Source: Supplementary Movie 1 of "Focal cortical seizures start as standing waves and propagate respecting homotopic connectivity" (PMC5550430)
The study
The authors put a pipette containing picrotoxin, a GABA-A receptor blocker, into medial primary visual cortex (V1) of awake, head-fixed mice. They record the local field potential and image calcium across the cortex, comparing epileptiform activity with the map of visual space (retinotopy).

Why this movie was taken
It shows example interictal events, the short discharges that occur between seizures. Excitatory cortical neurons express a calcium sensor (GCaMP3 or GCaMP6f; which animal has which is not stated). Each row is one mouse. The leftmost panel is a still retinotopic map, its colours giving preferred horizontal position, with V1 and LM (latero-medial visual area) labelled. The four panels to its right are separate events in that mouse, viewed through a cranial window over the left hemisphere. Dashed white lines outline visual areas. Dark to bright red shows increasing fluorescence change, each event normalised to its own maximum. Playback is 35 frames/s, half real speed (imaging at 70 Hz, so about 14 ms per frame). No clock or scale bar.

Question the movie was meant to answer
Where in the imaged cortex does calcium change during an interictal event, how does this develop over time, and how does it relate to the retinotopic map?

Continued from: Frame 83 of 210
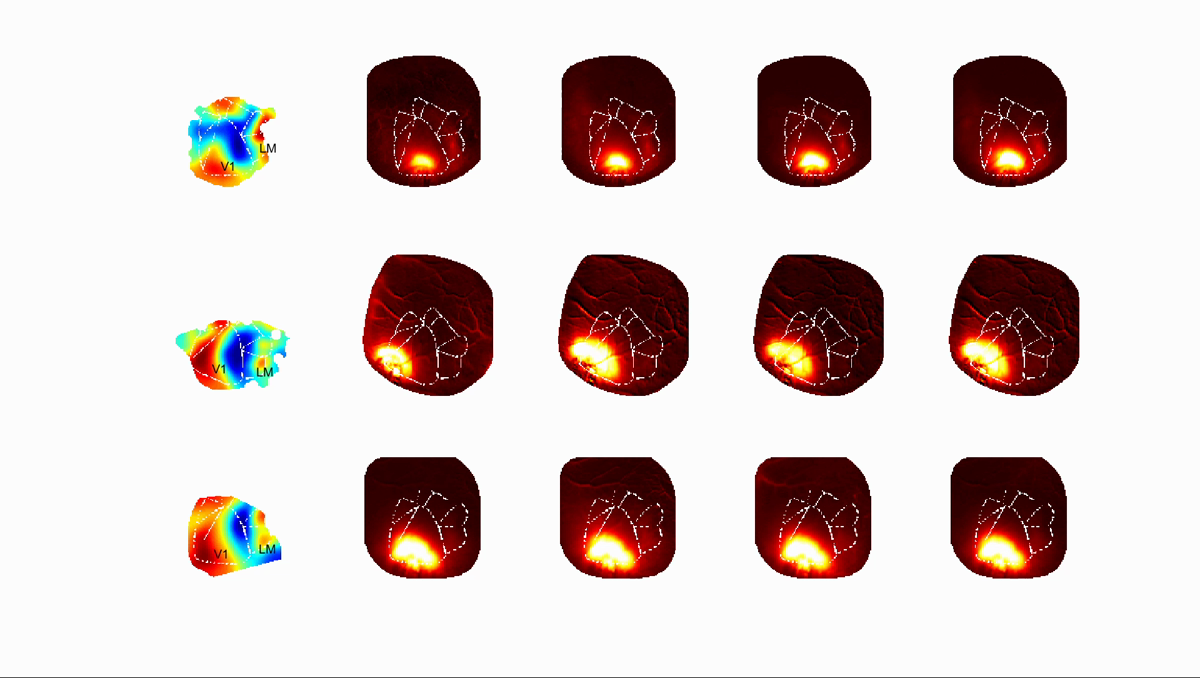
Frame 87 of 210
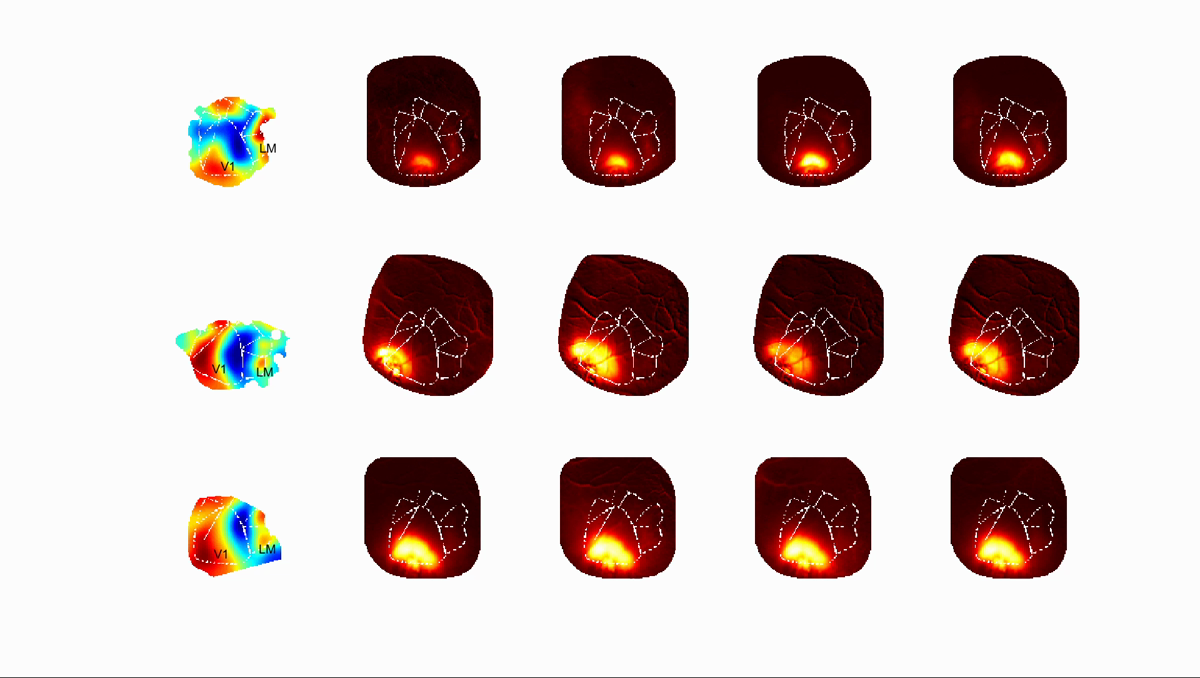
The cortex is now recovering in all three mice, and the discharge is fading where it arose. Over about 57 ms, the first mouse's V1 core keeps dimming, most in event one, with a weak but still separate patch left in LM. In the second mouse, the patch straddling V1's medial border comes off the display ceiling in all four events, furthest in event three. The third mouse's posterior-medial V1 has only begun to dim and contract.

No patch re-brightens and no front moves outward, so the network shows no sign of re-igniting. Most spiking has probably stopped, leaving calcium extrusion and GCaMP unbinding to set this smooth decline.

Events in one mouse share a sensor, so the GCaMP variant cannot explain their different decay. Event one in the first mouse also rose earliest, so part of its lead is timing; firing duration or calcium load may add to it. The weak LM signals in the other two mice fade alongside V1, with the third mouse's lobe still standing above the border cortex in all four events.

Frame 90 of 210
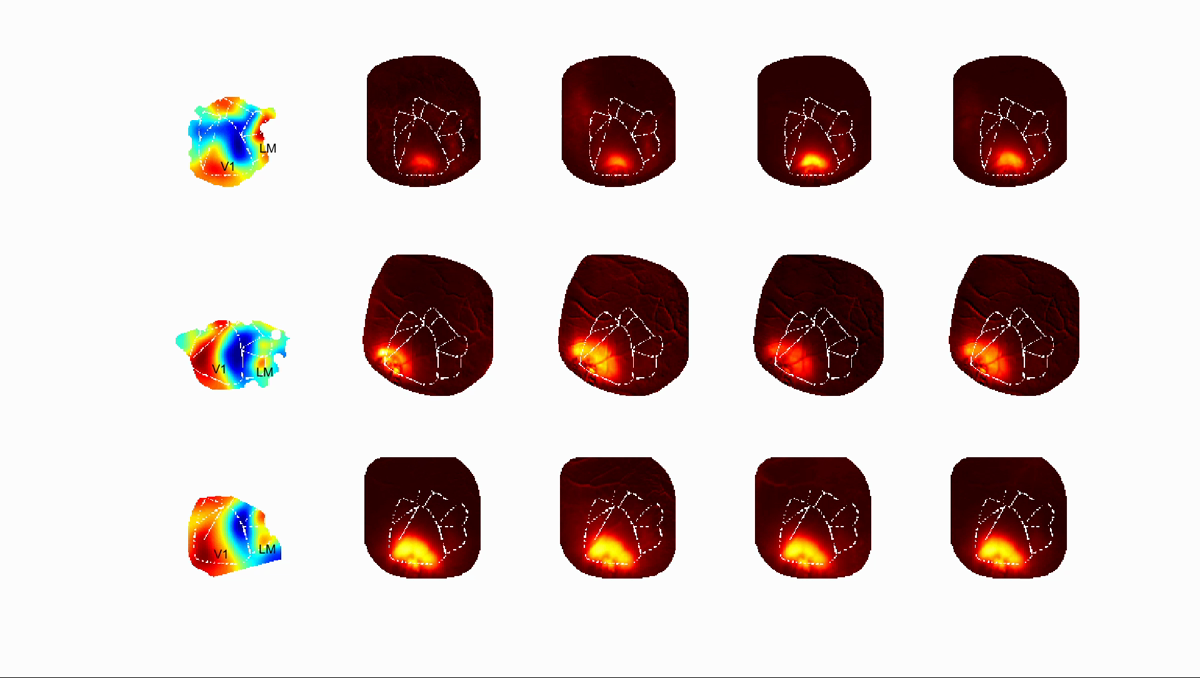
The neurons in the picrotoxin patch keep clearing calcium, and the third mouse has now clearly joined the decline. Over about 43 ms, its posterior-medial V1 drops below the display ceiling in all four events. In the second mouse, the patch straddling V1's medial border dims further, with event three still ahead. Event one is different: its brightest area draws back to a small spot at V1's medial corner, beside vessels, which could be a higher calcium load, later firing or movement contrast.

In the other events of these two mice, each patch fades across its whole area more than it retreats from one side. That fits neurons that fired almost together and are now recovering in parallel, rather than a travelling discharge with a trailing edge. Increased blood absorption probably adds little this early, about 0.3 s after onset: in awake mice, blood volume begins to rise about 0.2 s after whisker stimulation but takes about 0.75 s to reach a tenth of its maximum [PMC4517464].

The first mouse's V1 focus fades more slowly now, with LM still weakly visible at about a tenth of the display range. LM in the other mice declines in step with V1.

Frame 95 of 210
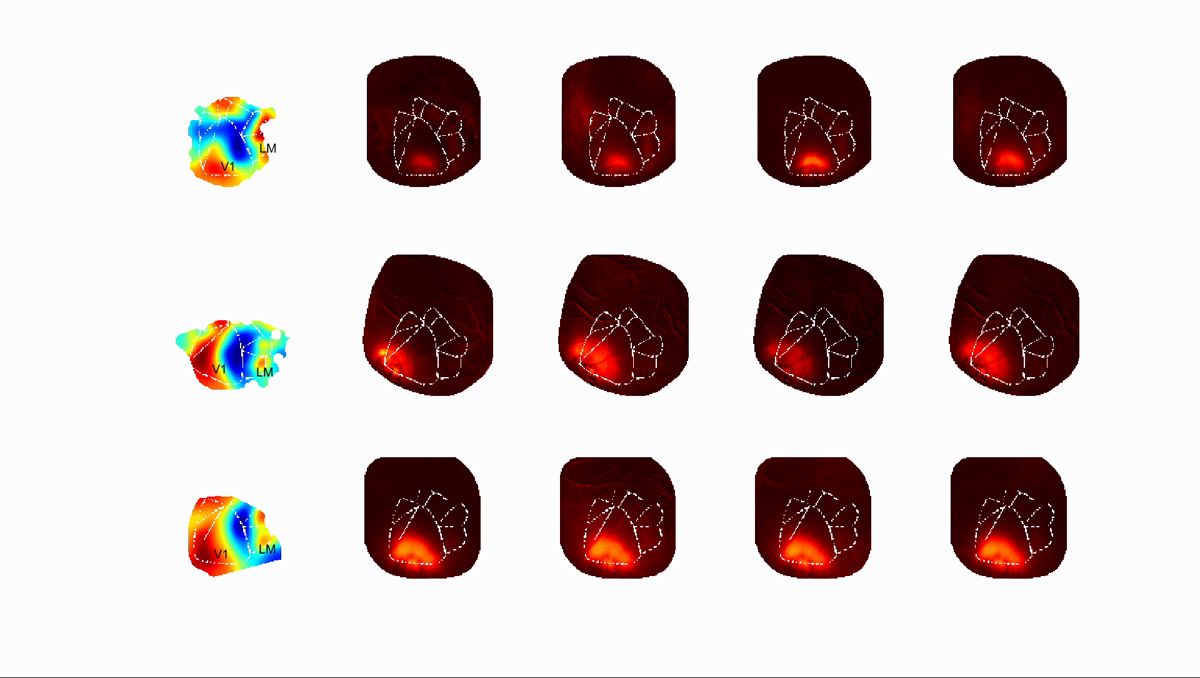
The disinhibited patch is still clearing calcium in place in all three mice, with no second discharge. Over about 71 ms, the second mouse's patch across V1's medial border fades steadily, and event one's small bright spot at the medial corner fades with it. That shared decline makes calcium in active neurons a more likely source for the spot than a fixed edge artefact, though movement could still contribute.

The third mouse's posterior-medial V1 also dims in all four events but remains brighter relative to its own maximum. Because these two mice rose at nearly the same time, onset timing explains little of this gap; longer firing, slower calcium extrusion or a slower GCaMP variant could explain it.

The first mouse's V1 focus keeps fading, with event three brightest and event one lowest. Its LM patch falls at about the same rate as V1 but can still be told apart from the border cortex. In the other mice, LM holds only a small remnant that shrinks with V1. With drive from V1 apparently over, the wider network is not sustaining activity that this imaging can detect.

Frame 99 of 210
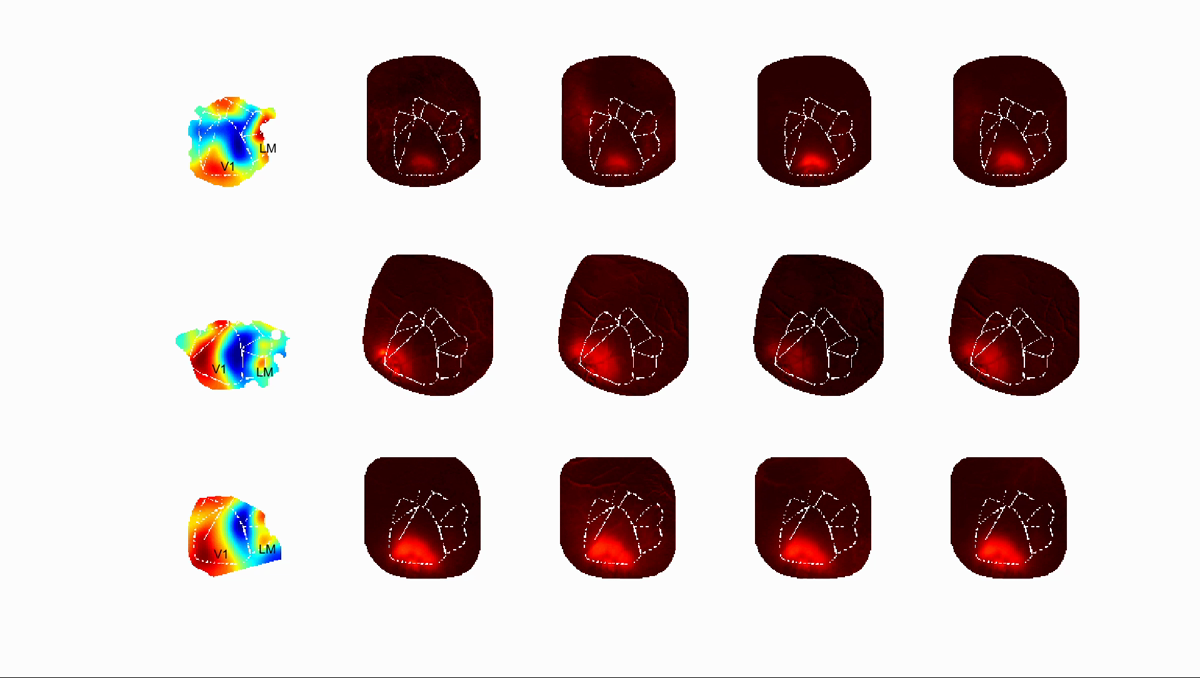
Neurons in the picrotoxin patch continue to clear calcium with no sign of renewed firing. Over about 57 ms, the third mouse's posterior-medial V1 dims most visibly, in all four events together, yet it is still the brightest of the three relative to its own maximum. The second mouse's patch fades on both sides of V1's medial border, so the neurons beyond V1, if they are the source there, recover along with those inside it.

Within each mouse, the events keep their order: event three stays dimmest in the second mouse, and event three brightest with event one dimmest in the first. Persistent offsets like these fit similar clearance after discharges that differed in timing, duration or calcium load, though normalised brightness cannot separate these.

The first mouse's LM site keeps a small remnant, about 3-6% of the display range, at the same place as its peak; LM in the other mice is close to the surrounding glow. Residual calcium is therefore concentrated where the discharge was strongest, around the V1 focus.

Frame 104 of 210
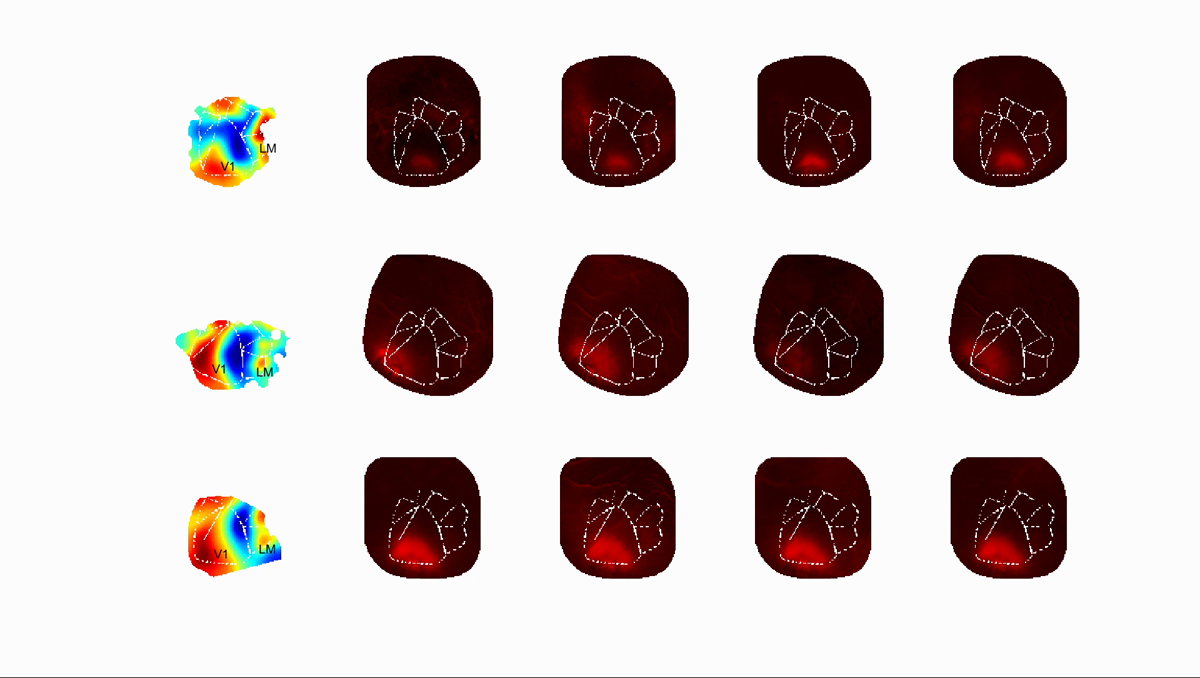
Neurons in the picrotoxin patch are still recovering without firing again, and in the first mouse the cortex beside the patch may now be falling below its surroundings. Over about 71 ms, the third mouse's posterior-medial V1 dims in all four events, and the second mouse's patch fades until event three is little more than a trace. The first mouse's focus changes least, as expected late in a decay that slows as calcium nears its resting level.

In the first mouse's first event, V1 just anterior to the focus has become darker than the rest of the window, which itself has slipped slightly below baseline. Neurons there may be firing less than usual, through intact surround inhibition or loss of excitatory drive. About 0.5 s after onset, however, increased blood volume could also be absorbing GCaMP light, and this signal cannot separate the two. If blood absorption is growing, it would also make calcium clearance look faster than it is.

No LM site shows a new response; only a faint remnant is left in the first mouse's events two to four.

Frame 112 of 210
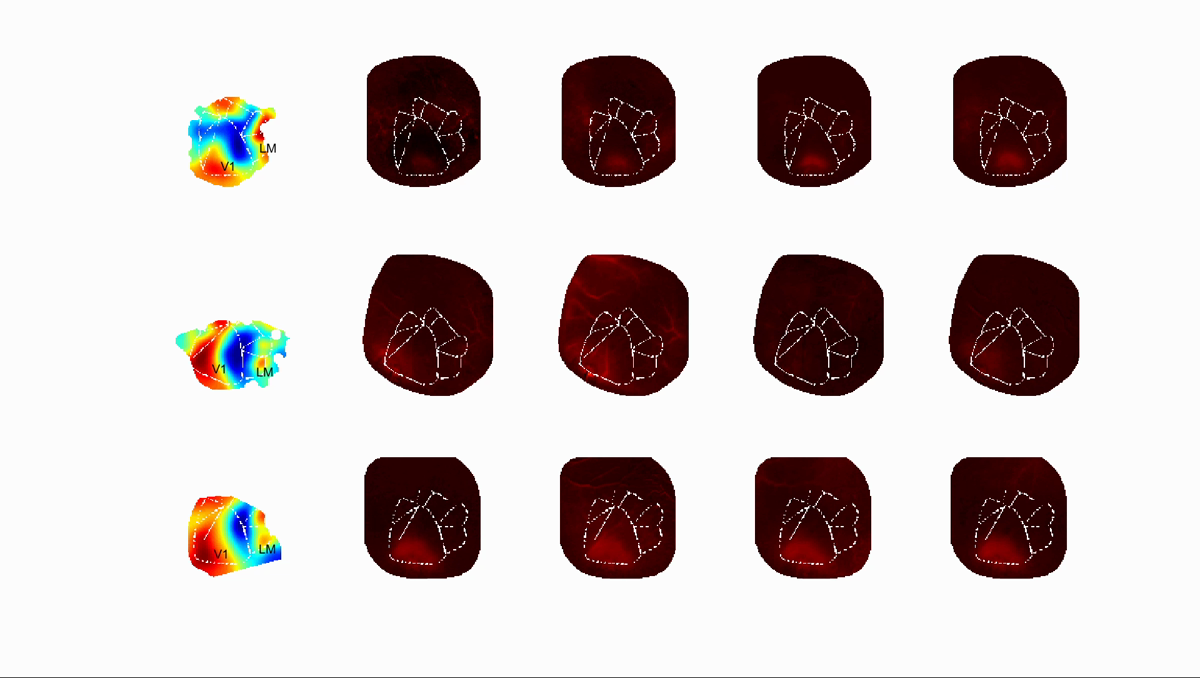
Neurons in the picrotoxin patch have cleared most of their calcium without firing again. Over about 114 ms, the third mouse's posterior-medial V1 falls to a dim remnant in all four events, and the first mouse's foci are faint. In the second mouse, event three is almost at background, and event one's bright spot at the medial corner has nearly gone.

The dark zone around the focus in the first mouse's first event deepens across V1, and a weaker one may be appearing anterior to the focus in the third mouse's first event. Slow growth about 0.6 s after onset fits increasing blood absorption somewhat better than before, but surround inhibition or lost excitatory drive remains possible.

The second mouse's event two brightens along vessels across the window, mostly within the last 30–45 ms. That is fast for blood flow and ignores area borders, so slight brain movement is more likely than renewed discharge. No distinct LM response appears.

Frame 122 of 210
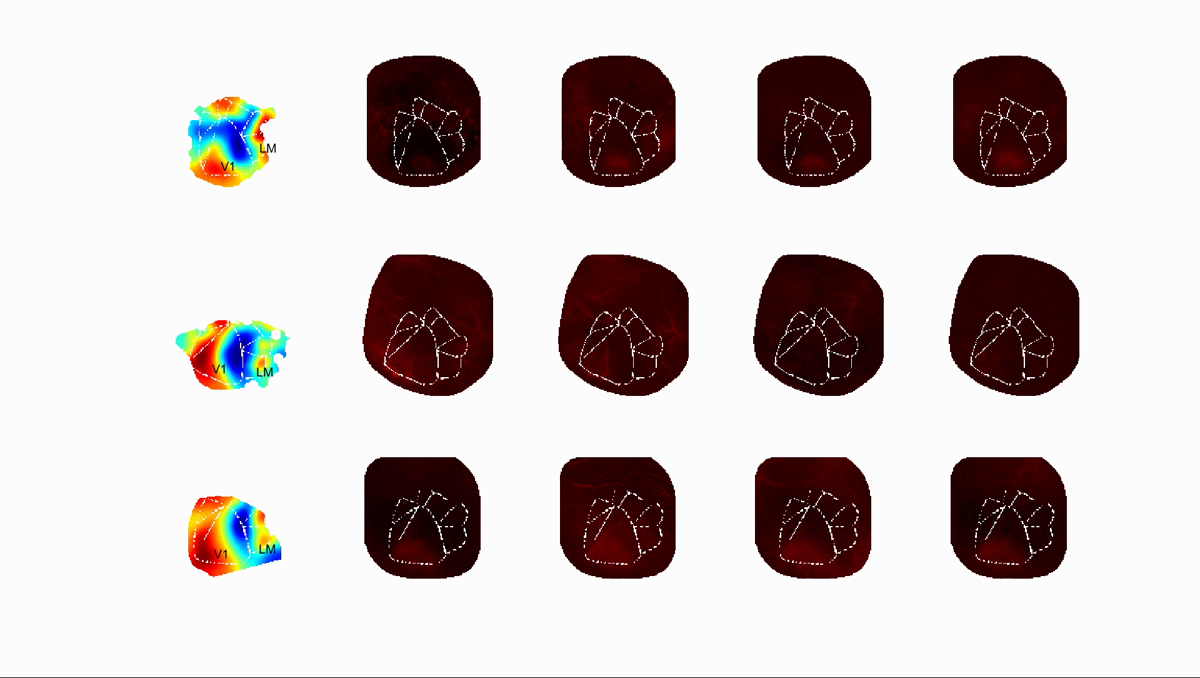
Neurons in the picrotoxin patch are close to resting calcium, about 0.75 s after the discharge began, and none has visibly re-ignited. Over about 143 ms, the third mouse's posterior-medial V1 fades to a dim remnant, the first mouse's foci become barely visible, and the second mouse's patch is almost lost in background.

As residual calcium falls, the below-baseline zone becomes easier to see. It stays deep across V1 in the first mouse's first event, and is now clearer anterior to the focus in the third mouse's first event and perhaps its fourth. Where it reaches past V1's borders, increased blood absorption is a likely contributor, since vessels ignore area boundaries; reduced firing in surrounding cortex remains possible.

The second mouse's event two briefly brightens further along vessels, then fades within about 70–100 ms without leaving a focus in V1 or LM. This supports movement over renewed discharge.

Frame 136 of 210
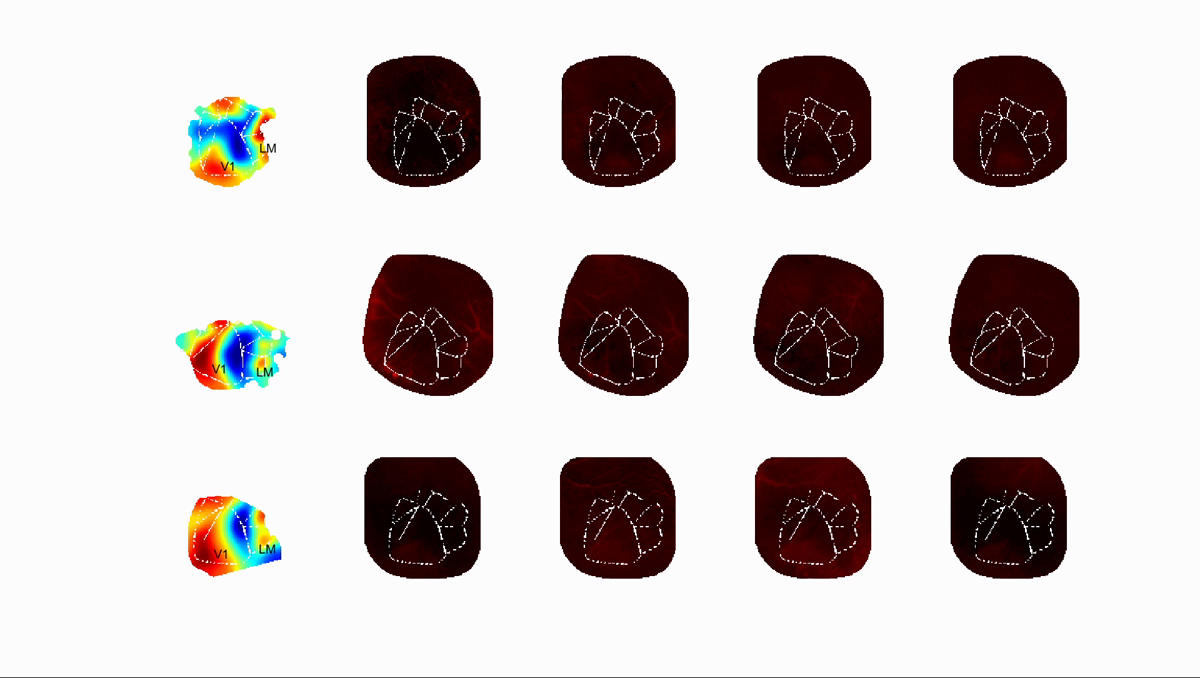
The neurons in the picrotoxin patch have almost returned to resting calcium, about 0.95 s after the discharge began. Over 200 ms, the third mouse's posterior-medial V1 dims to a barely visible remnant, and the first mouse's foci are nearly lost without re-igniting.

The below-baseline phase now dominates. It reaches well beyond the visual areas in the third mouse's events one and four and in the first mouse's event one, where most of the window has darkened. In the first mouse's event three and the second mouse's events two to four it is weaker and sits mainly over V1 and neighbouring visual areas including LM, while anterior cortex stays at or above baseline. A dip that follows the discharging areas fits local blood volume rising with activity, reduced firing after the discharge, or both; the window-wide dips could also include a general change in blood volume or brain state.

The second mouse's event one flares within about 30 ms along the medial window edge and vessels, then partly fades, most like movement. Its brightest point near V1 lies on the posterior border, away from the medial-corner spot seen earlier, so it does not tell us what that spot was. No discharge-like focus accompanies the flare in V1 or LM.

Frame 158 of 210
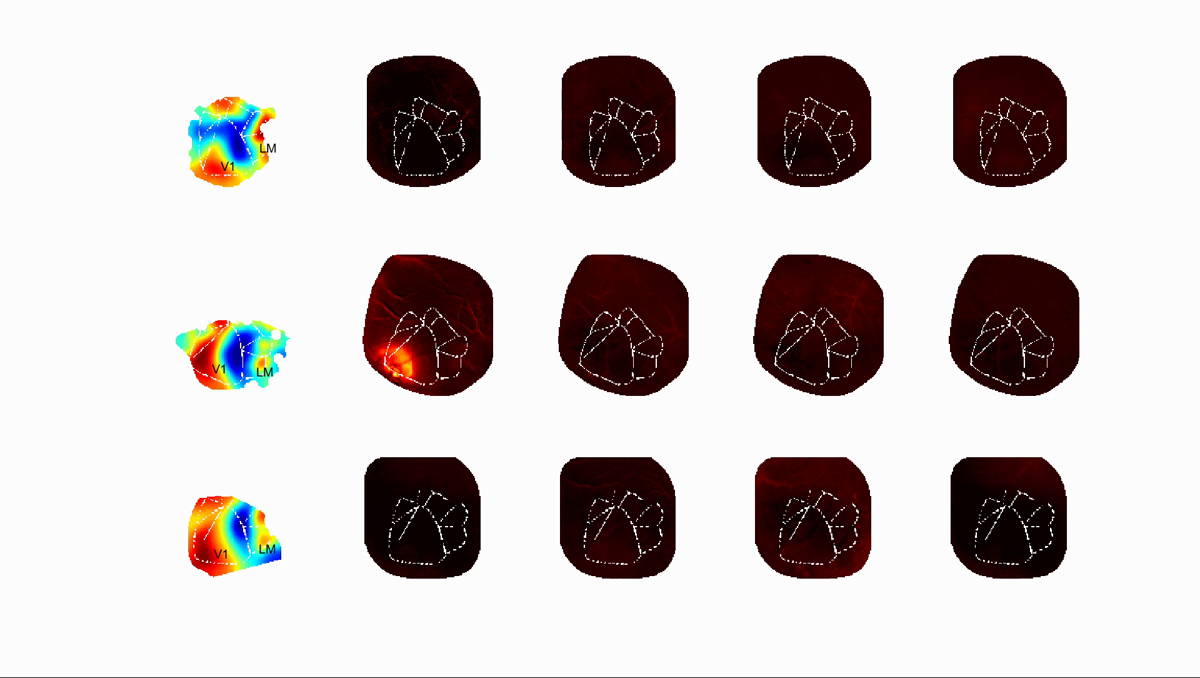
The disinhibited patch in the second mouse has fired again: in event one, a second discharge erupts in medial V1 and towards its medial border, at much the same site as the first, about 1.2 s earlier. The preceding flare fades, and the patch then shows no visible build-up until intense calcium appears within the last 57 ms or less. The network had therefore recovered enough by then to cross threshold again, probably as potassium currents and GABA-B inhibition waned and synapses regained strength. Fresh light-dark vessel edges across the window suggest brain movement alongside it, but movement alone would not explain this strong, area-filling focus. LM rises weakly at the same time, above the dimmer V1-LM border, but cortex lateral to LM brightens almost as much, so a projected response cannot be separated from movement here.

The other eleven events stay quiet, so recovery time or the chance spiking that triggers a discharge probably varies. Their V1 foci are essentially gone, while the below-baseline zone persists or deepens, most clearly in the third mouse's events one and four, still fitting blood absorption or reduced firing.

